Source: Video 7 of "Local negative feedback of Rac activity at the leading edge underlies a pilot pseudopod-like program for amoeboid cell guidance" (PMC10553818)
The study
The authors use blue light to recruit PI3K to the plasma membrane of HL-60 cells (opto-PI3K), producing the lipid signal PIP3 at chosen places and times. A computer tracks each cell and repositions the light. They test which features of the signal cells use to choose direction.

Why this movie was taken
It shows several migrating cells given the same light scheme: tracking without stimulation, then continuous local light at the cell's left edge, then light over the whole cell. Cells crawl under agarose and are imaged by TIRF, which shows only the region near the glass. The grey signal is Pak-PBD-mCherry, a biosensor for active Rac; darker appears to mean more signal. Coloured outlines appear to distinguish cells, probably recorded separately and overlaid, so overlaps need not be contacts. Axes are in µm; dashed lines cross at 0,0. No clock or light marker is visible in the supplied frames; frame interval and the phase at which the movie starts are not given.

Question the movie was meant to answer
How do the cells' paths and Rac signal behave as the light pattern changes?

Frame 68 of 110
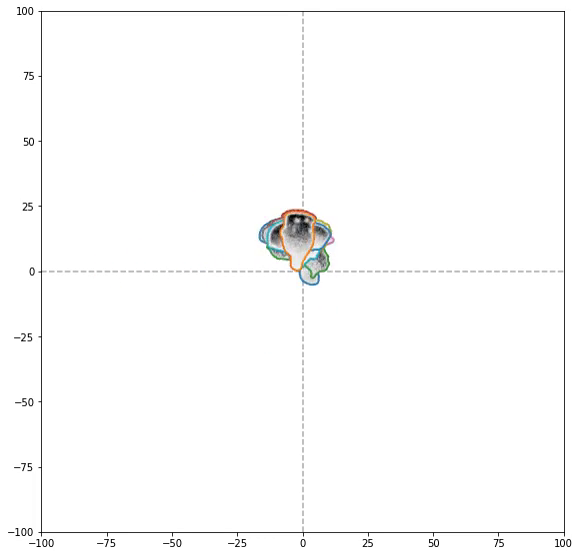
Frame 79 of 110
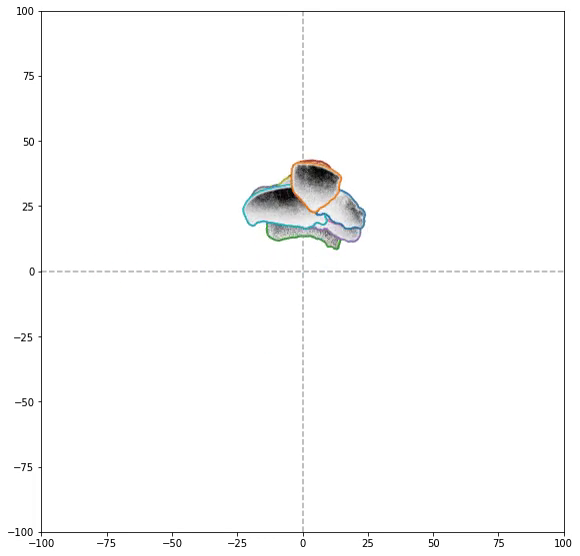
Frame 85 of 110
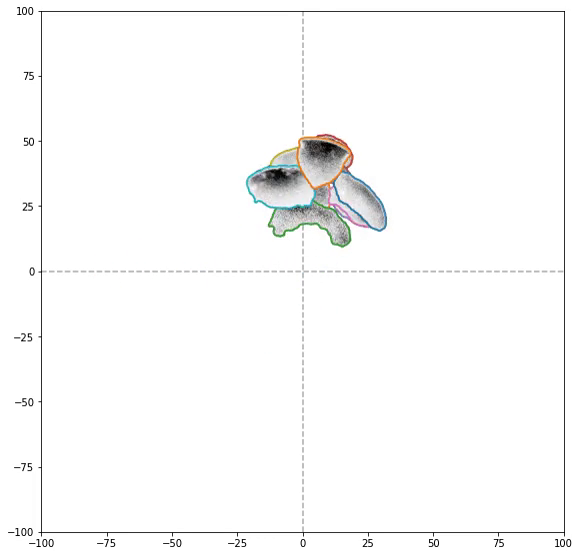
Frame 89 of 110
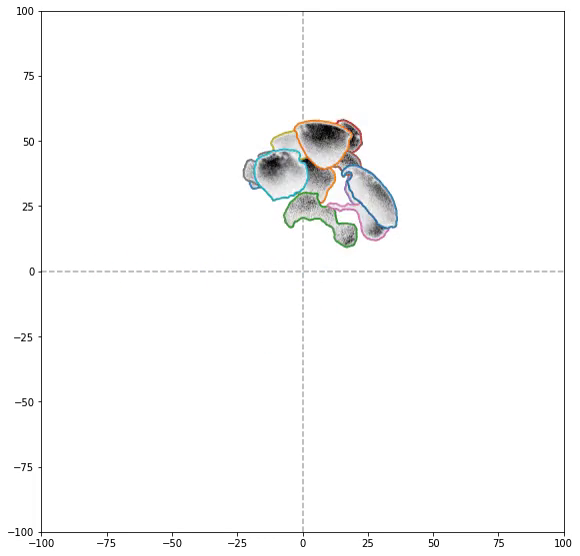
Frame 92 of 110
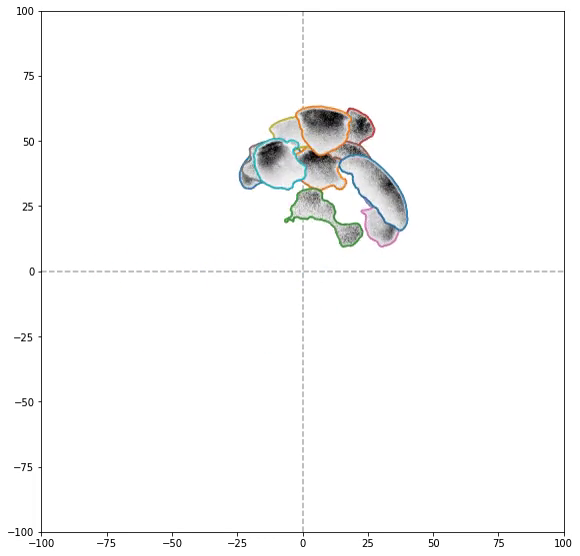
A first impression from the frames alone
Transient sideways spreading comes between loss of the local spot and the turns. Seen: after the spots vanish, several fronts widen at right angles to travel. The cyan-outlined cell becomes a crescent over about 30 µm wide by frames 71-79, then shortens and rounds by frame 89. The green-outlined cell spreads to both sides of the midline, and the leading wedge widens moderately. Clear heading differences come mostly afterwards. Known: raising Ras/PI3K-type activity favours broad fans in some amoeboid cells. Inference: presumed whole-cell PI3K may first enlarge the Rac front on both flanks, and competition or slower inhibition then trims it to one. The rightward turn would be a choice made from a widened front rather than direct steering. The later narrowing could be adaptation.

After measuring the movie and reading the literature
Cell fronts broaden under whole-cell light
When the light changes from one edge to the whole cell, a few crawling neutrophil-like cells spread sideways, before most of the turn in one clearly measured cell, but the paper already reports this sideways spread of the Rac signal and a cell can broaden as much without that light.

The deciding control is missing: no movie opened switches the light off after the left spot. The nearest check, a movie without global light, went against the claim. So it is untested whether global light caused the widening seen here.

Neutrophil-like cells were turned by light at their left edge, then lit all over. The first reader saw fronts spread sideways before headings parted and proposed that whole-cell PI3K widens the Rac front before one flank is trimmed.

Individual cells do spread: 2 of 2 that could be measured across the change, out of roughly a dozen overlaid outlines plus the S6 cell. Top orange widens from 14.4 µm (frame 66) to 24.3 (frame 88). In S6, width/length rises from 1.06±0.16 under local light to 1.42±0.07 at 14-50 s, then falls to 1.14. Cyan spans about 32 µm and shortens to 21.5 by frame 89, but its starting width is hidden. Green's two lobes are seen, not measured.

The order holds clearly in 1 of 2. S6's heading is 90° at 15 s, 83° at 42 s and 45° at 105 s. Orange shifts from 88° to 73° as it begins to widen; only its larger turn follows. The group's later fanning-out is partly a plotting effect, since all cells are centred and oriented at global onset.

Further results go against a special, transient stage. Orange was already 22-25 µm wide in the local phase and does not narrow again. S6 re-widens to 1.57 with no new light step, its Rac span stays within its earlier range, and its Rac offset gave no clear lead. In S3, the one cell traced broadens from 19.3 to 25.3 µm before its spot appears. Cyan ends turning left.

The source paper holds the core result. S3B names 'a lateral spread' of the Rac reporter under global light, and S3D shows gains at the flanks but not the centre, averaged over 39 cells; the text makes sensitive lateral edges the basis of turning. For this assay, Fig 5 and S11 give paths, angular velocity and PIP3, not width. S11 shows PIP3 rising faster on the right under global light in most cells, so the bias need not arise by trimming.

My reading: global PI3K probably contributes to early widening (0.6), as published; a required wide-front decision stage is unlikely (0.12). What is left as new is outline width and timing in this assay, resting on one clear cell.

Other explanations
1. Spontaneous width cycling, or recovery from narrowing during the tight local-light turn. For: S3 red cell x/y extents go 19.3/26.0 µm (frame 6) to 25.3/18.6 (frame 10), before its spot is seen at frame 12, then 27.3/18.6 at frame 13; orange was equally wide earlier; S6 re-widens with no new light step. Against: the paper's average Rac spread follows global onset, though that is reporter position, not outline width. Probability it explains most of the size: 0.5; it can coexist with the best explanation.
2. Alignment artefact: explains the group fanning out after the origin, but not the widening of single outlines. Sole cause: 0.05.
3. Overlap mistaken for one wide cell: excluded for orange and S6; unlikely but not excluded for cyan and green. Sole cause: 0.05.
4. Lasting switch to keratocyte-like fan motion: orange stays wide, but S6 and cyan do not hold one shape. 0.1.
5. More of the cell flattening into the TIRF zone: orange area rises 254 to 348 µm². Contribution: 0.2; not tested.
6. Turning and widening begin together, with no separate stage: orange's first 15° heading change accompanies widening; S6 speaks against. 0.35.

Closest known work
PMC10553818 (source; opened in passages) is the nearest: same cells, same reporter, lateral Rac spread under global light. Left as new: only outline width per cell, and its timing against the turn, after a left prestimulus - supported clearly in one cell.
PMC12874148 (opened in passages): models the same local-to-global assay; wave-pinning alone gives the initial turn but not the reversal, the full model accounts for paths. Passages read do not discuss a transient wide front.
PMC9563996 (opened in passages): Dictyostelium with raised Ras activity switches reversibly between amoeboid and fan shapes; different organism, no light step. It cites Miao 2017 for fans induced by raised Ras/Rap (not opened).
PMC2518103 (opened in passages): uniform PI3K activation polarises unpolarised HL-60 cells; PIP3 is first uniform, then enriched at the front about a minute later. Different start state.
PMC10150694 (not opened; abstract opening in searches): HL-60 fronts split by channel forks commit to one late; competition imposed by obstacles.

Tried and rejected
No light-off-after-left-spot movie was found among those opened, so the decisive control was not run. Tracing of green failed; blue and purple were not traced because they are hidden and colours repeat. Cyan values at frames 59-68 are broken arcs, not used as a starting width. S6 tracing fails at frame edges and near frame 79; those were filtered out by area. The left/right offset of the S6 Rac signal gave no clear lead before the turn, a negative result for flank choice. S3 red tracing fails when outlines cross; only frames with plausible areas are cited, and the other three S3 cells were not traced. S2 and S4 were viewed, not measured. Scripts at checks crashed.

